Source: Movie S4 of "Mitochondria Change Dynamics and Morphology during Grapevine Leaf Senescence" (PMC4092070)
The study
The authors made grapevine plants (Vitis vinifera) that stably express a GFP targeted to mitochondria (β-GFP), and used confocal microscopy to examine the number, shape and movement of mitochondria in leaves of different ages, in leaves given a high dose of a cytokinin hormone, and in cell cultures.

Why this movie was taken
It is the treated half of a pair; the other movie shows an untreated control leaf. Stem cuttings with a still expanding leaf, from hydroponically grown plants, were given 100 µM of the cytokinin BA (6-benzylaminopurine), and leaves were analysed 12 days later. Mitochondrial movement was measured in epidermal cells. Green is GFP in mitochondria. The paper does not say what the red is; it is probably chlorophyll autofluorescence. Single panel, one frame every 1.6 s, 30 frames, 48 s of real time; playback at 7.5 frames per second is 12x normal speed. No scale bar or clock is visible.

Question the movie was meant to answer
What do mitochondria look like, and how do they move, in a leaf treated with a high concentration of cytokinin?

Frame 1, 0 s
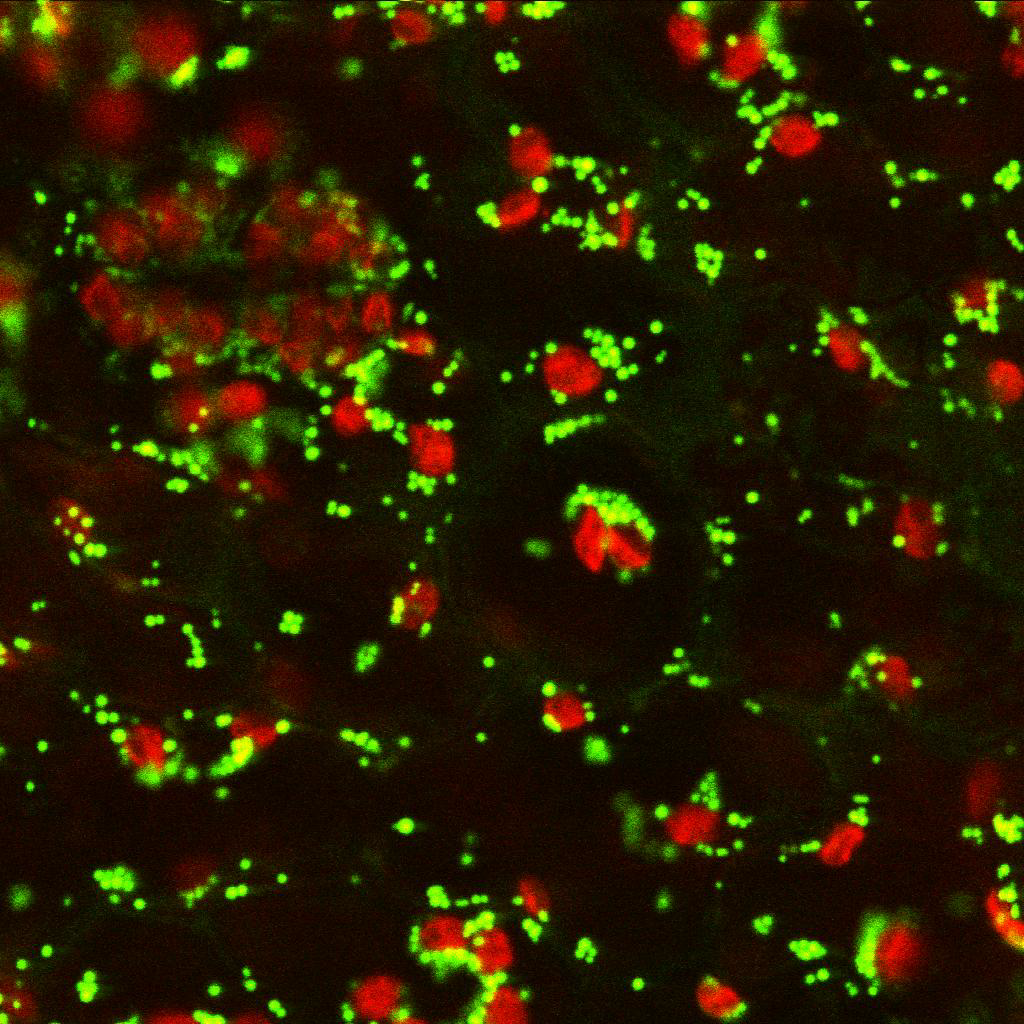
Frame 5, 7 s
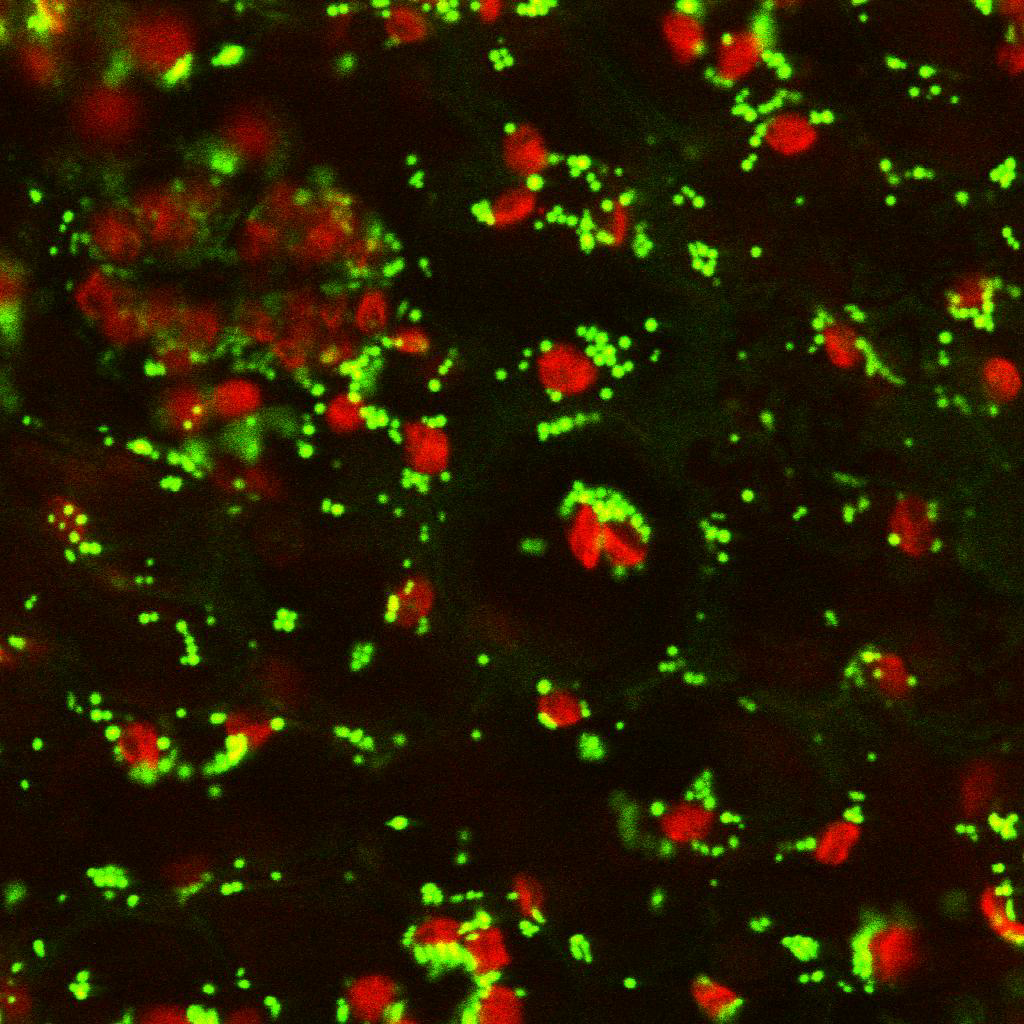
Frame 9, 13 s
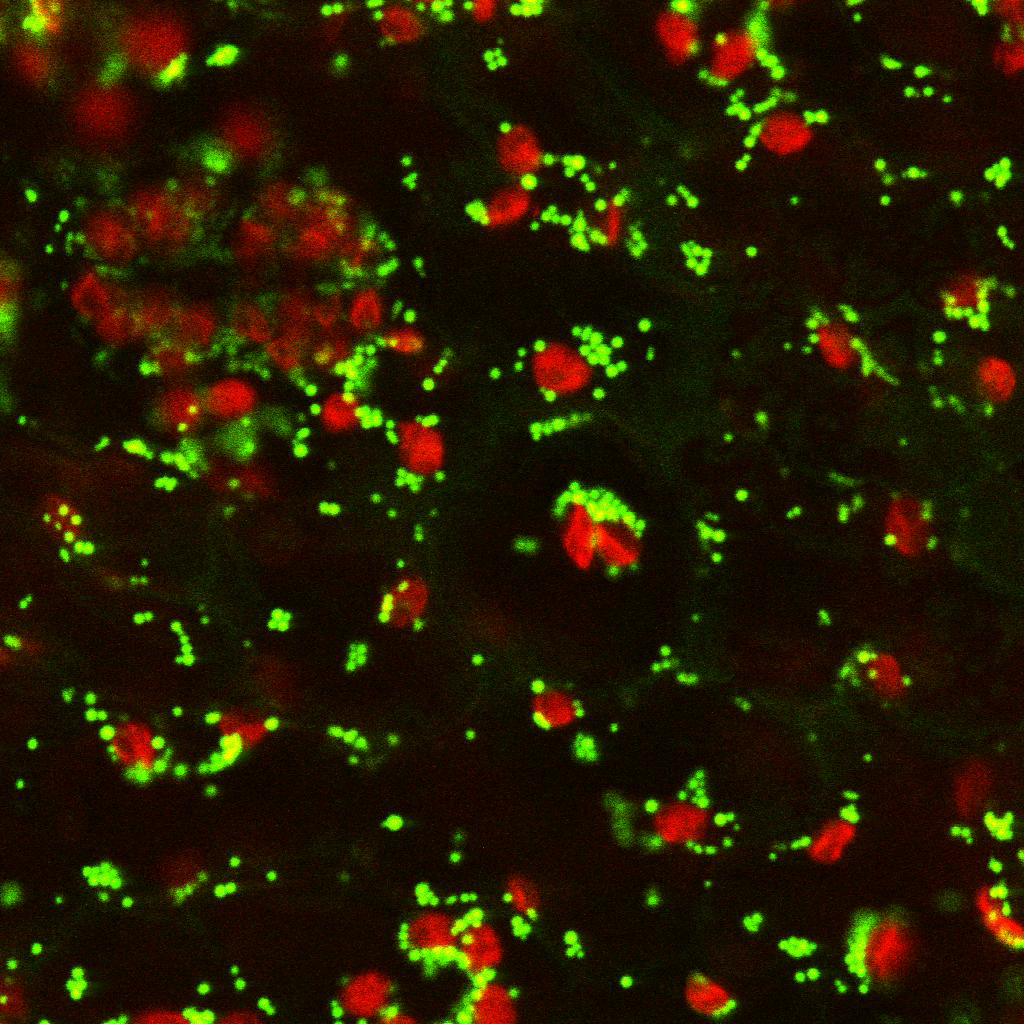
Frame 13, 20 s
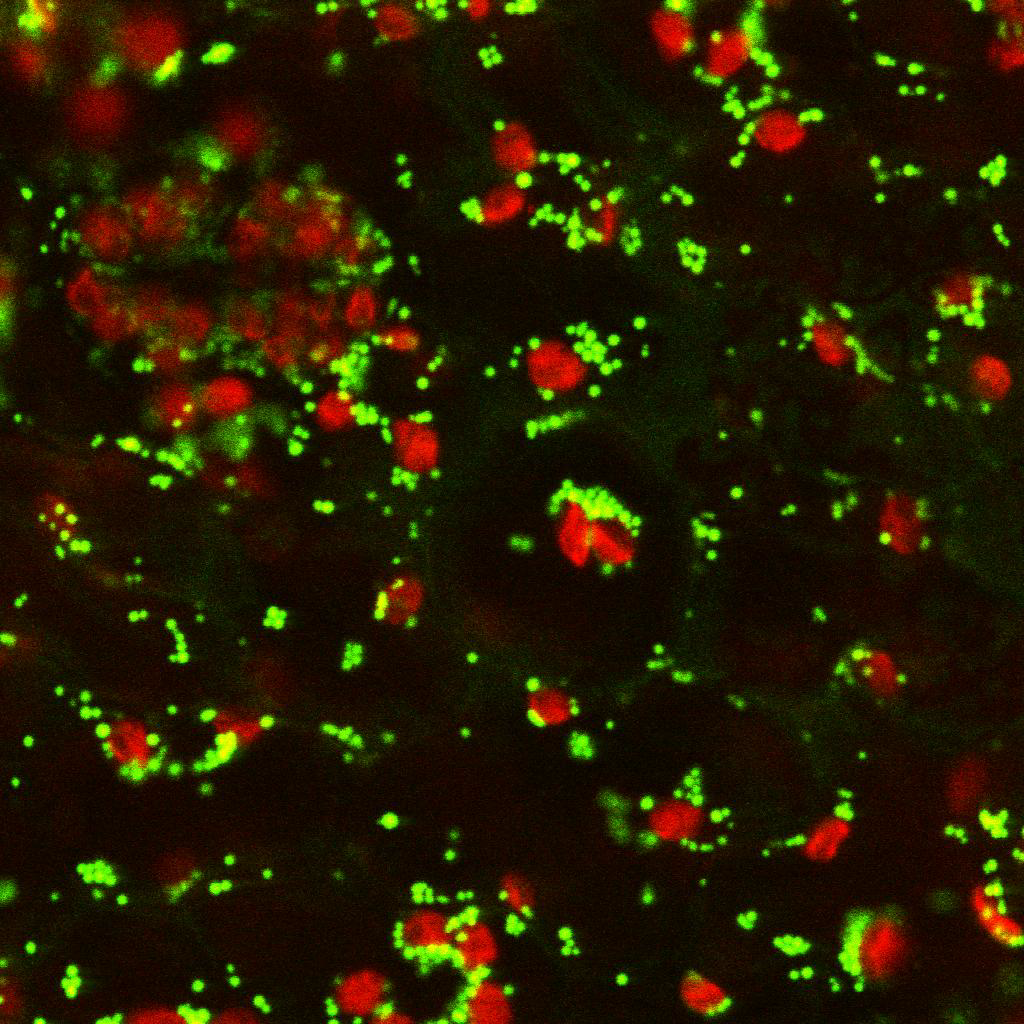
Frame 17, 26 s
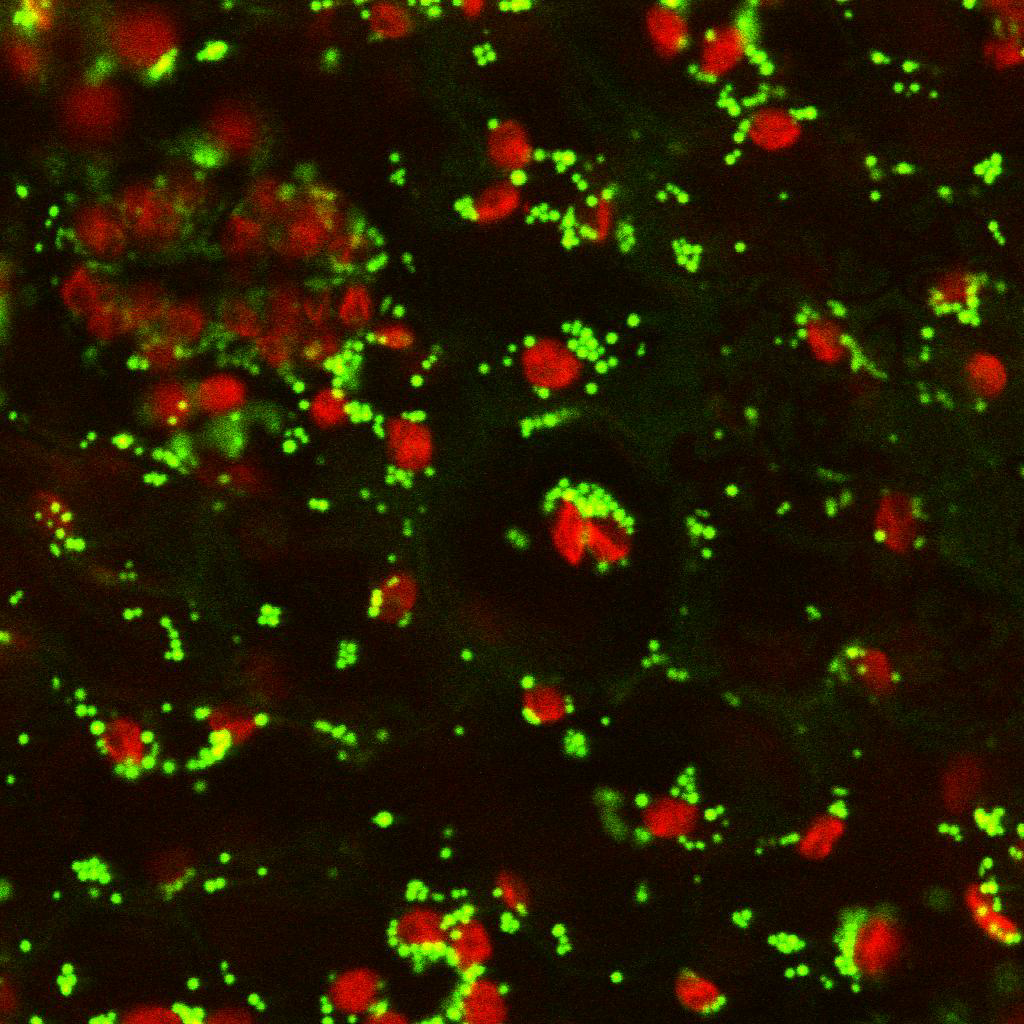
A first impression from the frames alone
Compact four-bead clusters recur in separate places and are rigid. Seen: several groups consist of four similar round mitochondria packed into a small square or rhombus. They stand apart from plastids and keep orientation and membership for 48 s, including after the jolt at 41 s. Rows and larger clumps also occur, so a preference for four is not proven. The notes mention the clusters but not that a recurrent number and equal bead size would itself be a clue. Inference: two rounds of division of one parent without dispersal would give groups of two and four with equal-sized members, whereas random sticking would give a broad range of numbers and sizes. The rigidity implies adhesion between neighbours or a shared envelope or cage.

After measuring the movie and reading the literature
Four-bead mitochondrial groups: real, barely favoured
In one hormone-treated vine leaf the round mitochondria form small tight groups, including a few neat foursomes that are at most slightly commoner than expected, and their rigidity says little because mitochondria that touch nothing hardly move either.

The tests that would settle the idea cannot be run here: following lineage over hours, three-dimensional counts in many leaves, and electron microscopy. What follows rests on one treated field.

After a high cytokinin dose this grapevine leaf has round, bright mitochondria that often touch. The first reader picked out rigid foursomes and suggested two rounds of division, held by adhesion or a cage.

The foursomes exist. Of eight followed by eye, two clearly keep four beads in a square throughout. One opens into a chain, two turn out to hold five or more beads as focus drifts, and others change outline. A single optical plane therefore miscounts.

The grouping is real: scattering the beads by a short distance leaves 5 expected fours against 17 seen. Whether four is favoured is weaker. Singles to fives number 156, 51, 20, 15 and 12. Against a smooth fall-off the excess is slight. Against random merging, fours are above expectation in 34 of 36 settings, below p=0.05 in 9, all overlapping views of the same beads. This goes against my reading, and I have lowered its likelihood for it. Pairs are not consistently in excess and threes are as uniform as fours, as repeated doubling would not predict. Brightness is a poor guide to volume because many bead peaks are clipped.

Rigidity is not particular to foursomes. Isolated mitochondria shift a median 2.0 px against their surroundings, fours 2.24 px. Touching beads in fours keep their spacing slightly better, 0.99 against 1.2-1.4 px, and more fours than singles stay within 3 px, so some adhesion is possible but not required. Motion is readily detected in the untreated and mature leaves, where the pattern decays to 0.57 and 0.35, against 0.88 here and 0.84 in natural senescence. The coherent slide and jolts are stage or tissue movement.

The paper reports rounding and slowing in text and Fig 5 and suggests cytoskeleton loss; it does not mention grouping. Large mitochondrial clusters are known in friendly mutants, and stress fragmentation in cold-treated Arabidopsis.

My reading, about 70% likely, is that mitochondria rounded up and nearly stopped, with touching ones forming groups of many small sizes. Beading in place is a plausible route, but is inferred. The division idea is not excluded for single groups. The controls have mostly rods and cannot test it.

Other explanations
1. Two rounds of division without dispersal (about 10%): predicts excess at two and four and equal members. For: weak excess at four, low spread in fours. Against: no consistent pair excess, threes equally uniform, no division seen in 48 s. Needed test, lineage over hours, cannot be run. 
2. In-place beading of rods or branched mitochondria into touching fragments: a variant of the best explanation, fits rods and branches in the control and grouping of three or more without pair excess; predicts mixed sizes and chains, which are present. Unobserved. 
3. Adhesion or shared cage: rigidity does not require it and one group opens; slightly steadier spacing of touching beads is compatible with adhesion. Electron microscopy cannot be run. Cage about 3%. 
4. Geometry and optical section: single-plane counting and linking distance alter sizes; the excess at four mostly appears at links 14-16 px, and some fours are fives. About 15% as the full cause of the excess. 
5. Dying or anoxic tissue with arrested streaming would give the same stillness; not separable in one movie.

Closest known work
PMC4092070 (opened, same movie): rounding and slowing reported; grouping not. 
PMC8112837 (opened, passages), the nearest on clustering: Arabidopsis friendly mutants have large mitochondrial clusters, more without autophagy. Same: clustered leaf mitochondria. Differs: mutant, large clusters, no group-size count in the passages read. 
PMC5666842 (opened, passages): cold causes transient DRP3A-dependent fragmentation. Same: fragmentation under stress; differs: no passage found on groups. 
PMC9467644, PMC9673927 (abstracts only): collective dynamics in msh1; senescence and mitophagy. 
Nine searches (titles and abstracts of open papers only) found no report of foursomes. Left as new: only small, round, touching groups in one BA-treated grapevine leaf, with a weak unproven excess at four.

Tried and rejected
Nearest-peak tracking: touching pairs looked steadier (net change 0.92 px against 1.6 px for pairs 15-20 px and more), but with swaps among touching beads; repeated with mutual matching, where the difference shrank to 0.99 against 1.2-1.4 px in fours. Rotation of foursomes against triangles and squares of isolated beads: foursomes rotate more (median 5.9 degrees, n=5, against 0.78, n=65), not used because widely spaced groups have a longer base. Template following in controls lost most objects in two movies, so those values favour slow ones. First tile-correlation script failed, rerun in a check. Group counts were not compared between movies because brightness and thresholds differ. A geometric size null understated the excess at four; random merging was added. Amplitude equality is not a volume measure because of clipping.

